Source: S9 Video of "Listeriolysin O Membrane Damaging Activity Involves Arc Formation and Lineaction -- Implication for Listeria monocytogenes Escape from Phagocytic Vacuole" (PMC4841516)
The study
The authors use high-speed atomic force microscopy (HS-AFM) to film purified listeriolysin O (LLO), a cholesterol-dependent toxin of Listeria monocytogenes, acting on artificial lipid bilayers supported on mica. They vary membrane cholesterol and pH. No cells are present.

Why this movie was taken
It belongs to a series at 0, 10, 20 and 40 mol% cholesterol, and is the 40 mol% case (the rest of the membrane is DOPC). LLO is at 500 nM, in 20 mM MES, pH 5.6, 100 mM NaCl, 1 mM EDTA, at room temperature. There is no fluorescent marker: colour reports surface height, brighter meaning higher, with a full colour scale of 13 nm. Single panel, 600 nm image size (about 2 nm per pixel), one image every 3 s, 85 frames, so roughly 4 min. No clock is printed, and the time of the first frame relative to toxin addition is not stated.

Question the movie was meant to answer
At this cholesterol content, what do the toxin and the membrane surface look like, and does either change over time, where and how fast?

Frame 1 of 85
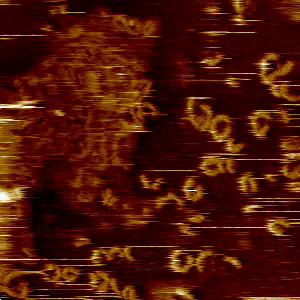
Listeriolysin O is a pore-forming toxin acting here on a supported bilayer of DOPC and 40 mol% cholesterol, its membrane receptor. From other work on this toxin family, soluble monomers bind cholesterol through their tip domain, diffuse on the membrane and join side by side into arcs and rings. These prepores then collapse as they drive β-hairpins through the bilayer; for LLO, from 10–11 nm to about 7 nm above it [PMC5381700]. Incomplete arcs can also perforate, leaving a pore bounded partly by protein and partly by lipid edge. The pH of 5.6 mimics the acidified phagosome from which Listeria escapes. The series asks how cholesterol affects assembly and whether the membrane itself then changes.

Assembly is already well advanced. The toxin forms open arcs, hooks, linked arcs and a few nearly closed rings, the clearest about 40–50 nm across, so many oligomers seem to have stopped growing before closure. Streaks across the scan suggest mobile toxin, as reported for suilysin prepores [PMC4381977], though tip contact could contribute.

The low ground carrying these arcs is mostly smooth, like the bilayer on which arcs assemble in the paper's 20 mol% movie, so it is probably membrane still whole. A faint grainy patch already lies beside a ring pair near the lower edge. A plateau a few hundred nanometres wide, crowded with faint curved features, stands higher; it may be toxin-laden bilayer or ground coated with toxin. One frame cannot show whether the oligomers have inserted.

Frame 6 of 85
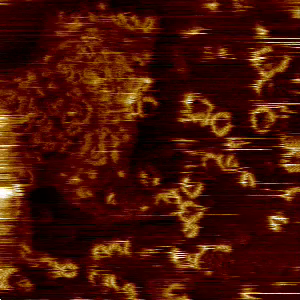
LLO oligomers are still rearranging, not locked into finished rings. On the lower ground, two touching rings stay joined for the whole 15 s. A neighbouring arc goes back and forth between open and nearly closed, so its latest closure may not last. The ring-and-arc pair below them holds until the last few seconds, then appears as a looser chain of linked arcs. Farther down, streaky toxin has become a chain of loops and hooks, probably because mobile arcs docked and slowed. Oligomers that can still shift and change partners may be prepores, or inserted arcs with a flexible lipid edge; height alone does not separate these here.

Near the lower edge, the membrane itself is changing: the grainy patch beside a ring pair becomes clearer and widens to roughly 50 nm, with one arc lining its near side and another strand coming to lie along its upper side. The arcs may be opening a lesion here.

On the plateau, individual arcs and small loops now stand out, with lower gaps between them, especially on its left flank. Toxin may be settling or the membrane between arcs lowering, though steadier tip tracking could also sharpen them. The plateau's steep border and the hollow beside it barely move, so the visible spread starts from arcs on the low ground instead.

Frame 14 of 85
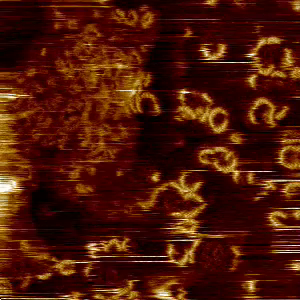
LLO oligomers are now opening and linking to enclose larger patches. In the mid-field column, one ring stays nearly closed for about 12 s, then opens toward the plateau within one or two images. Its wall joins a neighbouring arc to bound a much wider loop. Near the upper edge, a linked pair of arcs spreads into an open ring about 80 nm across. Lower down, an arc swings outward to the far side of a patch of similar width. These outlines are larger than the nearly closed rings, so several arcs probably share each border.

Ground inside the wide loops looks grainy, unlike the smooth surroundings. In the paper's 20 mol% movie, the same grain covers the ground beside the bilayer before any arcs assemble, and arcs then push its border into the smooth membrane. These loops are therefore probably lesions in which the bilayer has been disrupted, with arcs lowering the cost of its lipid edge. Their interiors are not lower, but they need not be: in the cholesterol-free movie, the ground beside the bilayer fills with grain to slightly above bilayer height, probably as toxin adsorbs.

The arc that had nearly closed reopens and stays a hook, while the touching pair persists. The plateau border hardly moves, so the change is confined to toxin-bounded patches.

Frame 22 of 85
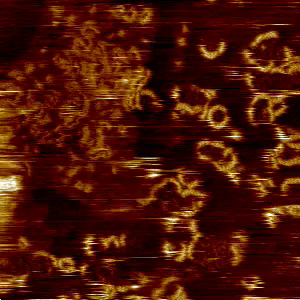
LLO arcs keep exchanging partners over these 24 s, and their links now bound larger compartments. In the pair below the long-lived small ring, the inner wall between two lobes loses its link on one side within about 12 s. The lobes become one elongated loop with a stub of the old wall inside, and this shape holds. In the mid-field column, the crooked wall first rounds outward. The hook beneath it then straightens and joins the chain above, mostly in the last 6 s, while the arc across the grainy patch gains a segment at its upper end.

Whole arcs swinging and relinking explain this better than monomer-by-monomer growth, since the pieces keep their approximate length. LLO pores and arcs have been seen to coalesce in other bilayers too [PMC5381700]. Their contacts are probably weaker than the bonds within each arc. The small ring, with no free ends, barely changes.

The grainy patch persists as its border shifts, and grain also appears within the newly joined loops, so disrupted ground is growing behind the arcs. The plateau edge stays put, so this loss proceeds from arc-bounded patches on the low ground, not from the plateau's rim.

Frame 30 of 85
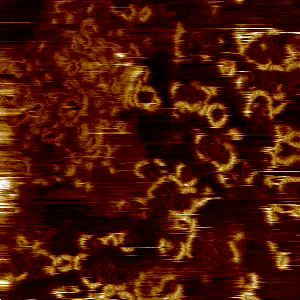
LLO arcs are both closing and opening, depending on what their free ends meet. Beside the plateau, an attached hook stays open for most of the interval, then closes within about 6 s into a ring roughly 50 nm across. It may have gained or captured a short arc, though a hook bending shut could look similar.

Below the long-lived small ring, the elongated loop loses its upper wall within about 6 s. Its remaining wall rounds out around an area about 80 nm wide, so that shape was less stable than it seemed. Near the top, a hook holds for about 15 s, then breaks up quickly, leaving a separate strand and fragments around a wider patch. Both enlarged areas turn from smooth to grainy as they open, so the bilayer there is probably being disrupted as the toxin border moves out, within seconds of the border's change.

At the plateau's lower edge, streaky toxin settles into an open loop. A small pit also appears within the plateau and persists, perhaps a local membrane defect; the outer border barely shifts.

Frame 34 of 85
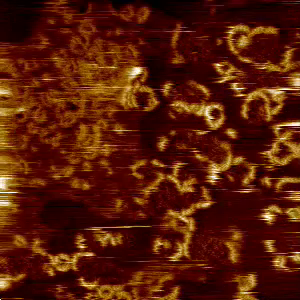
LLO's closed rings hold while the arc-bounded borders come apart, so closure seems to stabilise the oligomer. The long-lived small ring and the newly closed ring beside the plateau both persist. Below the small ring, the wide loop loses most of its plateau-facing wall within about 6 s. A compact piece then lies roughly 70 nm nearer the plateau, probably part of that wall swung outward or carried off, and faint graininess extends toward it. The disrupted patch may be spreading where its protein rim failed, although the brighter background in the last image makes its height unreliable.

The opposite wall stays curved and, beneath it, short arcs reorganise into an open side loop. Above the small ring, the larger loop's upper arc also separates from its lower wall. Near the upper right, streaky toxin settles into a smooth, inward-curling border, consistent with mobile arcs docking. This border re-forms about 20–30 nm nearer the plateau than the wall it replaces, so here too the toxin rim has moved into smooth membrane. The plateau's own edge scarcely moves.

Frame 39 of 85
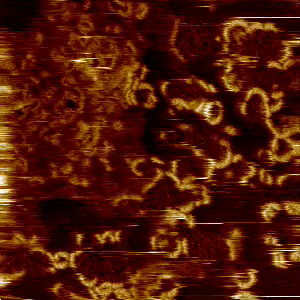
LLO arcs keep redrawing the borders between membrane patches. Beside the dark, smooth ground, the open arch keeps its curvature while a strand from its free leg reaches the linked arcs below, joining them within the last 6 s. Existing oligomers probably docked end to end, since growth of a new arc would not require the arch and its neighbours to keep their shapes.

The opposite happens in the large upper loop. Its lower wall straightens, then loses its middle within about 3 s, so its grainy interior meets the grainy ground below. Two lesions have probably merged. The dark ground beside the arch stays smooth, probably an island of surviving bilayer between them. The loop's inward curl also fades. Nearby, a thin strand bows more gradually around a rounder grainy patch.

The compact piece shed from the broken mid-field loop briefly resembles a hook, then fades, so it was not a stable new rim; grain nevertheless reaches up to it. Both closed rings persist, and the plateau edge barely moves.

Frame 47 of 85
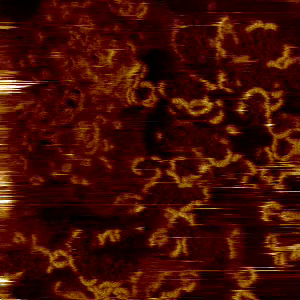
LLO's small closed rings are not permanent: the long-lived one in the mid-field column holds for about 12 s, then opens within roughly 9 s. Its far wall remains as a short arc, while the piece facing its neighbour becomes part of an elongated loop about 45 nm long. Subunits or short arcs were probably exchanged where the two oligomers touched. This weakens my earlier suggestion that closure stabilises an oligomer, although the ring beside the plateau stays closed.

Near the upper right, the lower hook fades about midway, and strands near its site then reach the loop below. The smooth border above holds until the last 3 s or so, when its corner breaks and leaves two strands around the grainy patch. Along the lower edge, streaky toxin settles within about 12 s into an elongated loop roughly 90 nm long, consistent with mobile arcs docking.

The plateau edge scarcely moves. The final dimming spans the whole image, so it is not evidence of collective insertion.

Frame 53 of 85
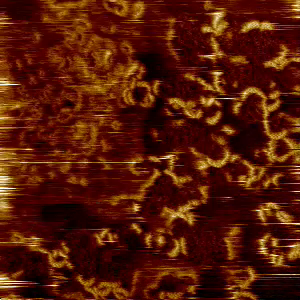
LLO oligomers go on trading closure in one place for opening in another. In the mid-field column, the elongated loop formed from the lost small ring opens within about 9–12 s, leaving its lower wall and separate short arcs, so that partner exchange gave only a temporary product. The small ring near the lower edge of the field also breaks into compact pieces about midway, while the ring beside the plateau remains closed.

Below the mid-field loops, the hook weakens as a slanting strand becomes continuous with the arc beneath it. Together they form a longer plateau-facing border around the grainy patch, again suggesting that existing arcs dock end to end to rebuild a toxin rim. Toward the lower right, streaky toxin settles over about 9 s into an open ring roughly 50 nm across, probably from mobile arcs becoming held.

The plateau edge and the dark ground barely shift. Remodelling therefore remains confined to arc borders, and the general brightening of the last image says nothing about membrane height.

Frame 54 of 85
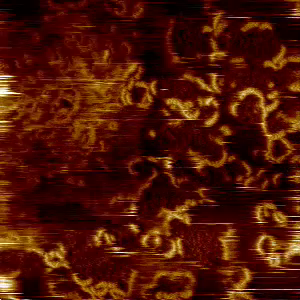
Over these 3 s, LLO mostly keeps its layout, and the real changes are small adjustments at arc ends. Near the lower edge, compact pieces now appear as a nearly closed ring about 40 nm across. The ring breakage I described there may therefore have been temporary, with the arcs staying close enough to rejoin, although incomplete tracking could also have made one ring look fragmented. Where the grainy mid-field patch meets the plateau, a faint strand has become a smooth arch, probably a loose arc docking with the linked pieces beside it. The opposite wall of that patch turns streaky, so part of its rim may have come loose.

The ring beside the plateau and the tailed ring below the dark hollow both persist. The lower plateau looks darker and less textured, but the dimming follows whole scan lines, so it does not yet show toxin insertion or lipid loss.

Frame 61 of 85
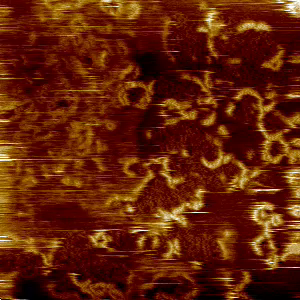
LLO assemblies keep joining and opening, and a broken border again lets disrupted membrane patches merge. In the mid-field, the curved arc joins its neighbour early on and they stay linked, but in the last 3 s the arc's plateau-side tail disappears. The grainy ground on either side then becomes continuous, probably because that part of the rim detached. The general brightening makes the grain easier to see, but these patches were grainy before it.

Between the dark hollow and the mid-field column, a hook slowly gains a trailing strand over about 15 s and, in the last 3 s, closes into a ring roughly 40 nm across, probably by capturing that strand. Elsewhere rings come apart: the tailed ring below the hollow opens into a branched strand, and the 40 nm ring near the lower edge separates again into two facing arcs. Its rejoining was therefore brief, and its earlier breakage was probably real.

Toward the lower right, the open ring stretches over about 9 s, and a strand links it to the ring pair above. That link lasts, while the ring itself later becomes an angular, partly open loop. The plateau-side ring and plateau border persist, so remodelling still occurs mainly at arc contacts and free ends.

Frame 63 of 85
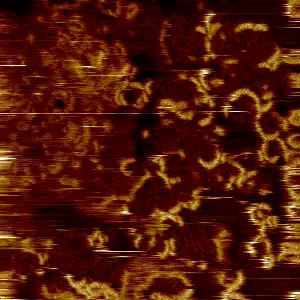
LLO keeps most of its network over these 6 s, so relinking is limited to a few free ends. Near the lower edge, toward the right, a slanting strand gains a second arm within about 3 s, giving a crossed junction. Streaky signal already lay where that arm appeared, so a mobile arc probably docked there. Beside the open arch, the side loop also becomes more nearly enclosed, while the ring below it loosens along its lower outer side. In the mid-field, a thin strand extends from the linked arcs toward that ring, but only in the last image, so it may not be a stable bridge.

The plateau-side ring persists, and the two facing arcs near the lower edge remain apart. Grain fades in several enclosed patches as the whole image dims, which shows that its visibility depends partly on imaging. Their toxin borders remain and no smooth ground returns with sharp edges, so nothing suggests that the lesions have resealed. The small plateau pit looks darker, but the same dimming prevents concluding that it deepened.

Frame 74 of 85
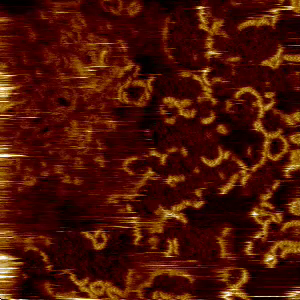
LLO arcs again trade one border for another, this time while a small ring closes. Within about 6 s, strands link the branched arcs to the mid-field chain, almost completing a rim. That link thins and parts over the next 12 s, and brief streaks across the gap do not restore it. Meanwhile, a strand docks between the same branch point and the ring below the arch. The ring closes at roughly 40 nm across and stays closed for at least the last 12 s.

Between the dark hollow and the mid-field column, another small ring holds for about 9 s, opens into a tailed hook for roughly 12–15 s, and is a ring again in the last few images. Toward the lower right, the angular loop loses one wall within about 6 s, and its lower piece joins neighbouring toxin. The small ring above it holds, then opens into a branched strand in the last 6 s. Near the lower edge, the crossed junction keeps its slanting strand while the second arm comes and goes, so that contact is probably weak. Near the upper right edge, streaky toxin begins to resolve against the end of a free-standing arc in the last few images, probably a mobile arc docking.

The plateau-side ring persists. A second dark spot on the plateau may be another pit, but it is too faint to establish a new membrane defect.

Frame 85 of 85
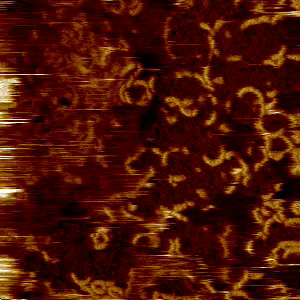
LLO is still making and breaking contacts at the end of the movie, but most arcs now keep their places. Near the upper right edge, a free-standing arc about 60 nm long lengthens to more than 100 nm as toxin docked at its end becomes continuous with it. Below the open arch, strands come to enclose a second compartment above the ring in the last few images. The ring itself gaps at its lower outer side for about 9 s and then looks closed again, while the strand beneath it loses the branch point that held it. The oval ring between the dark hollow and the mid-field column, roughly 30 by 40 nm, sheds a short tail early and stays closed.

In mid-field, the plateau-side hook and its neighbouring arcs intermittently outline a loop, and the slanting wall below blurs in some images but is present at the end. In the last 6 s, streaky toxin nearby resolves into a new arch, probably a mobile arc being held.

The plateau-side ring and first small pit persist; the second pit remains unconfirmed. On the arc-bearing ground, grain now surrounds most arcs and smooth membrane survives mainly as islands and a narrow strip beside the plateau. At 40 mol% cholesterol, LLO has therefore probably disrupted most of the bilayer on this side, although inserted oligomers cannot be told from prepores here.

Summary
LLO oligomerises on cholesterol-rich bilayers into arcs and rings which, from other work, can insert as pores or line lipid edges. At the start, separate arcs and small rings lay on smooth low ground, probably intact bilayer, beside a crowded plateau. Within about a minute, arcs had swung and docked end to end around wider compartments (63 s). Grainy patches grew inside these and merged where borders broke. On the arc-bearing side, smooth membrane fell from roughly four fifths of the toxin-free ground to about a third by 138 s, then changed more slowly. The arc borders near the upper edge advanced about 60–75 nm toward the plateau, mostly before 140 s, and then stopped.

Rings and contacts kept exchanging: one long-lived ring opened near 130 s, while the plateau-side ring lasted from about 87 s to the end. Remodelling slowed: the overlap between toxin outlines 30 s apart rose from about 0.4 early to 0.6 late. The plateau lost contrast and crowded texture late on, for reasons this movie does not settle.

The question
At 40 mol% cholesterol, LLO appears mostly as open and linked arcs, with few closed rings. Both toxin and surface change. Individual contacts form or break within 3–12 s, mainly at free ends and shared walls. Grainy ground spreads over one to three minutes from toxin-bounded patches toward the plateau (frames 1, 22, 47, 61, 85), by a few hundred nm² per second in the arc-bearing half during the first two minutes.

The grain is best read as disrupted membrane. In the 20 mol% movie it covers the ground beside the bilayer before arcs assemble and then spreads behind them. In the 10 mol% movie, the growth of grainy ground gives about 340 nm²/s, close to the 300 nm²/s the authors report for membrane disruption. Grain is not lower than bilayer in any of these, and in the cholesterol-free movie the open ground fills to slightly above bilayer height while the bilayer resists, so missing depth does not argue against lipid loss. The answer is clear for toxin shape and timing, good for patch growth up to about 140 s, poor for depth and insertion. A cholesterol trend in rate cannot be read from this movie, which starts with lesions already open.

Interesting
First, several arcs become stranded. The mid-field hook and crossed strands barely change from 138 to 252 s, with grain around them, whereas the upper free-standing arc stays put but lengthens late as streaky toxin docks to it. Arcs left behind in grainy ground may rest on mica after losing mobile lipid, and stay able to bind new toxin. I am moderately sure they persist, less sure why. Depth profiles, force curves and single-arc tracking in raw height data would test this.

Second, closed rings differ in lifetime. The plateau-side ring survives beside an outer, partly concentric arc, while other small rings open and some reclose within about 15 s. Nesting or the neighbouring plateau may stabilise it, but with one example confidence is low. Rings were the majority of LLO assemblies on bilayers with even more cholesterol in another AFM study, where pores and arcs also coalesced into irregular larger pores [PMC5381700], so lifetimes with and without neighbours, across lipid mixtures and toxin densities, would be informative.

Third, a small pit persists within the plateau without visibly spreading, whereas patches elsewhere enlarge. The plateau may be toxin-packed bilayer, an added lipid layer (collapsed lipid plateaus were seen with suilysin [PMC4381977]) or ground already coated with toxin, and each would limit growth differently. I am fairly sure the pit persists, unsure of the cause. Raw height profiles, comparison with toxin-free bilayers and variation of toxin density or imaging force would separate toxin damage from a bilayer defect or tip damage.

